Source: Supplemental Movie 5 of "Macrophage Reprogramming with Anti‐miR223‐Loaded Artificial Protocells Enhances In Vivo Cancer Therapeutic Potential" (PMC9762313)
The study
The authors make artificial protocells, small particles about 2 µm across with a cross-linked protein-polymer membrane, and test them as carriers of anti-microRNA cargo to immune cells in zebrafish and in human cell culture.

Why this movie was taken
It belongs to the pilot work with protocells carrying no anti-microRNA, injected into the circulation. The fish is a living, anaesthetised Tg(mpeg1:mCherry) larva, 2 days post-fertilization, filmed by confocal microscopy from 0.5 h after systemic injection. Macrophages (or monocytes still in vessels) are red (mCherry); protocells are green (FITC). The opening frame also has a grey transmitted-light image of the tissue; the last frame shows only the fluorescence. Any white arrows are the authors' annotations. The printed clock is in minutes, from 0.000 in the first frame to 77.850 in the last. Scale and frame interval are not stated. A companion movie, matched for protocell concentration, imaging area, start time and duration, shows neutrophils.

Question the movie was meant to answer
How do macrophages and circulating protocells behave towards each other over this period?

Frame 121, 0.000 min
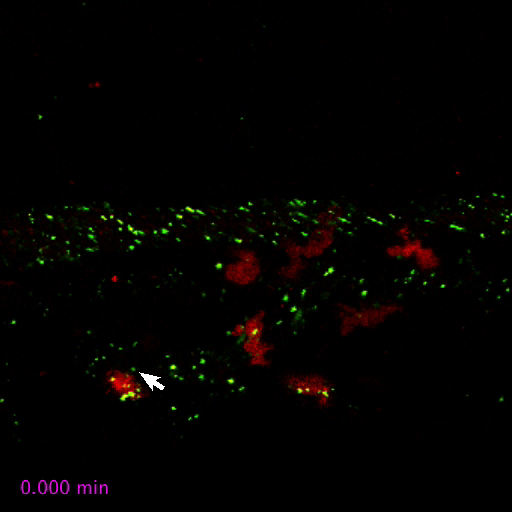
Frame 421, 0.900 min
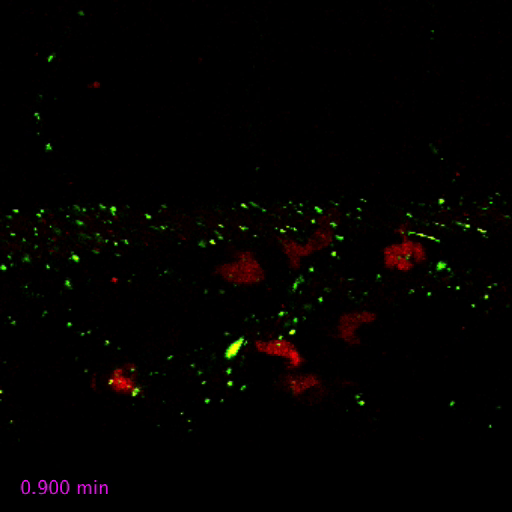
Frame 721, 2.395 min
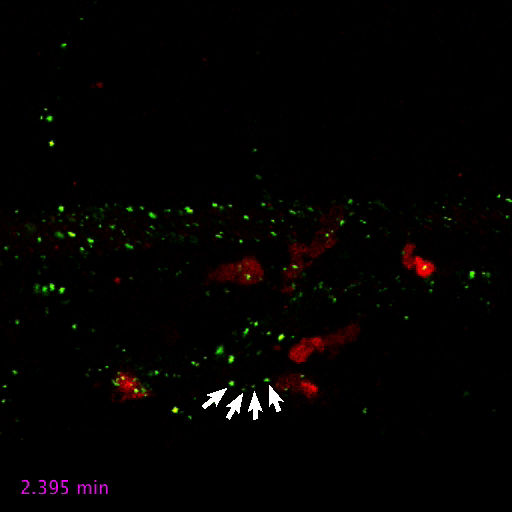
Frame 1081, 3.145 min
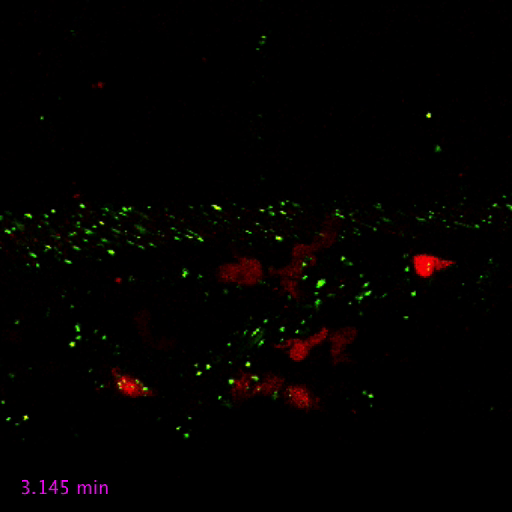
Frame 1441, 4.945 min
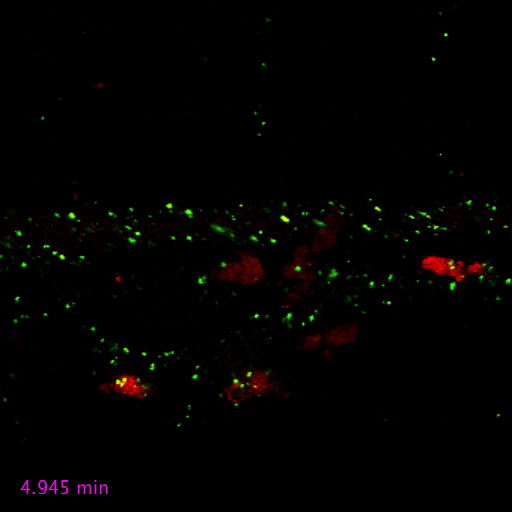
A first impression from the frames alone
Captured protocells have already stopped before macrophage membrane visibly reaches them. Seen: in all three arrowed episodes the target holds its place over successive short-interval scans while other protocells change position, and only then does a process, extension or cell edge reach it. Inference: arrest may be a separate step before engulfment, through endothelium, a sticky protocell coat or a process too thin to see, so it could limit which cells become loaded. In other zebrafish work, venous scavenger endothelium binds circulating particles, but the last event is at artery level. The authors' arrows select successful events, so the sequence cannot be called general.

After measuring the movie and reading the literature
Some marked protocells were parked before macrophages arrived
In one zebrafish movie, four of the six particles that the authors mark as being taken up held still for about 20 seconds to almost three minutes before any visible part of a macrophage reached them, but whether this parking is needed for uptake could not be tested.

What cannot be told comes first. Nothing here labels the vessel wall or macrophage membrane, and captures straight from flow could not be counted, so neither the cause of arrest nor its importance for uptake was tested.

What is seen is narrower than the first reading. Four of six arrowed protocells, in three episodes in one fish, held still before any visible macrophage reached them. In the fast stretches a new scan comes every 9 s. In the first episode the target keeps its place for only three scans before a process arches over its far side and draws it about 11 pixels to the cell. In the second, two targets stay put from clock zero until the cell arrives at about 2.5 to 2.9 min, with near-background red round them. The third of that row crept about 10 pixels and then held; the fourth did not hold, although its identity may have switched. In the third episode the target holds for 11 scans, is touched, left, and enclosed about a minute later. But a macrophage edge had been 2 to 4 pixels from that site just before, so a residual filament is possible.

Stationary spots are common away from macrophages: 111 sites lasted at least six scans, against about 1.2 expected after random shifts, at every threshold tried. Most lay tens of pixels from any macrophage. Two other movies show the same. Repeated use of a narrow lane, or fixed autofluorescent specks, could inflate these counts. Movie S3 looks like the third episode rendered in 3D and is not a replicate.

Several counts go against parking as the main route to uptake. A macrophage came near at the loss of only 7 of 111 sites; 56 persisted and 48 vanished with no macrophage near. Tracks first seen on macrophages, 27 and 30, outnumber the two parked-then-covered candidates in each stretch, though movement inside cells confounds them. The arrows select successes.

Endothelial attachment is inferred. The paper mentions limited endothelial uptake and trapping, and latex particles adhere to endothelium in the same vessels (the nearest paper opened). Slow or narrow plexus vessels would also fit, since stationary spots are commoner there than in the artery band.

The paper calls the captured particles free-circulating and gives under 30 s from contact to engulfment. These pixels qualify both statements for a few events. Figures S3 to S5 were not viewed as images. What remains new is the order of events in four of six marked cases: a new case of a known kind.

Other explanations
1. A macrophage filament too thin or dim already holds the target. For: the fourth target moves ahead of the visible edge; episode 3 parks where a macrophage edge had just been; a possibly invisible macrophage-particle link is described in zebrafish. Against: near-background red round two long-held targets; most stationary sites lie tens of pixels from mask. About 0.25 overall, 0.5 for episode 3.
2. Selection: direct capture of a flowing particle leaves no 'before' image at 9 s sampling. Cannot be excluded, and it blocks generality. First appearances on mask (27 and 30 tracks) outnumber parked-then-covered candidates (2 and 2), but are confounded by movement inside cells; they count against, not for, arrest as the usual route.
3. Chance coincidence in uniform flow: excluded by the shifted null. Not excluded: successive particles passing through the same narrow lane, since the shift destroys lanes; or fixed autofluorescent specks, since there is no pre-injection frame. These could inflate the census but less easily explain targets that are then displaced or enclosed.
4. Spots inside unlabelled cells or wedged in slow plexus. Not excluded, about 0.2. Stationary share is higher in the ventral plexus (17% and 13%) than the artery band (8% and 3%), which fits slow or narrow vessels as well as sticky endothelium.

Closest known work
Nearest: PMC4802177 (opened by keyword): latex particles in 2-day zebrafish either adhered to the endothelium or were taken up by macrophages; tethers were pulled from endothelium, and particle-macrophage contact was tested with tweezers. Same vessels, adhesion and uptake. Left as new: only the order, stationary first and macrophage later, for 4 of 6 arrowed protocells in one fish.
PMC8384253 (opened by keyword): endothelial vesicles transferred to intravascular zebrafish macrophages that protrude into the lumen; prior arrest not described in the passages read.
PMC9665412 (opened by keyword): Stabilin-2 endothelial clearance of polymer nanoparticles in the caudal vein, without significant macrophage uptake.
PMC6783440 (abstract only): Kupffer cell capture of circulating fungi.
From memory only, not retrieved and not tested: zebrafish vesicle studies (Hyenne 2019, Verweij 2019) describing endothelial arrest and patrolling-macrophage uptake; if as recalled, they leave little new.

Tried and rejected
The first tracker failed on target 1 and had gaps on others; local following replaced it but jumped identity for arrowed targets 3 and 4 in some scans, so their paths are read partly by eye. Red in the target itself cannot prove a macrophage coat: episode 3 red/green before capture (0.39-0.61) falls within bright outside spots (5-95%: 0.25-0.67), though its early values exceed the four long-parked ones measured (0.29-0.49). Automatic capture census: 2 candidates per epoch, one of the four being a macrophage-edge spot rather than a clear parked one; too few to give a rate. Loss of a stationary spot mixes tracking break with true release. Brightness continuity of census spots was not tested.

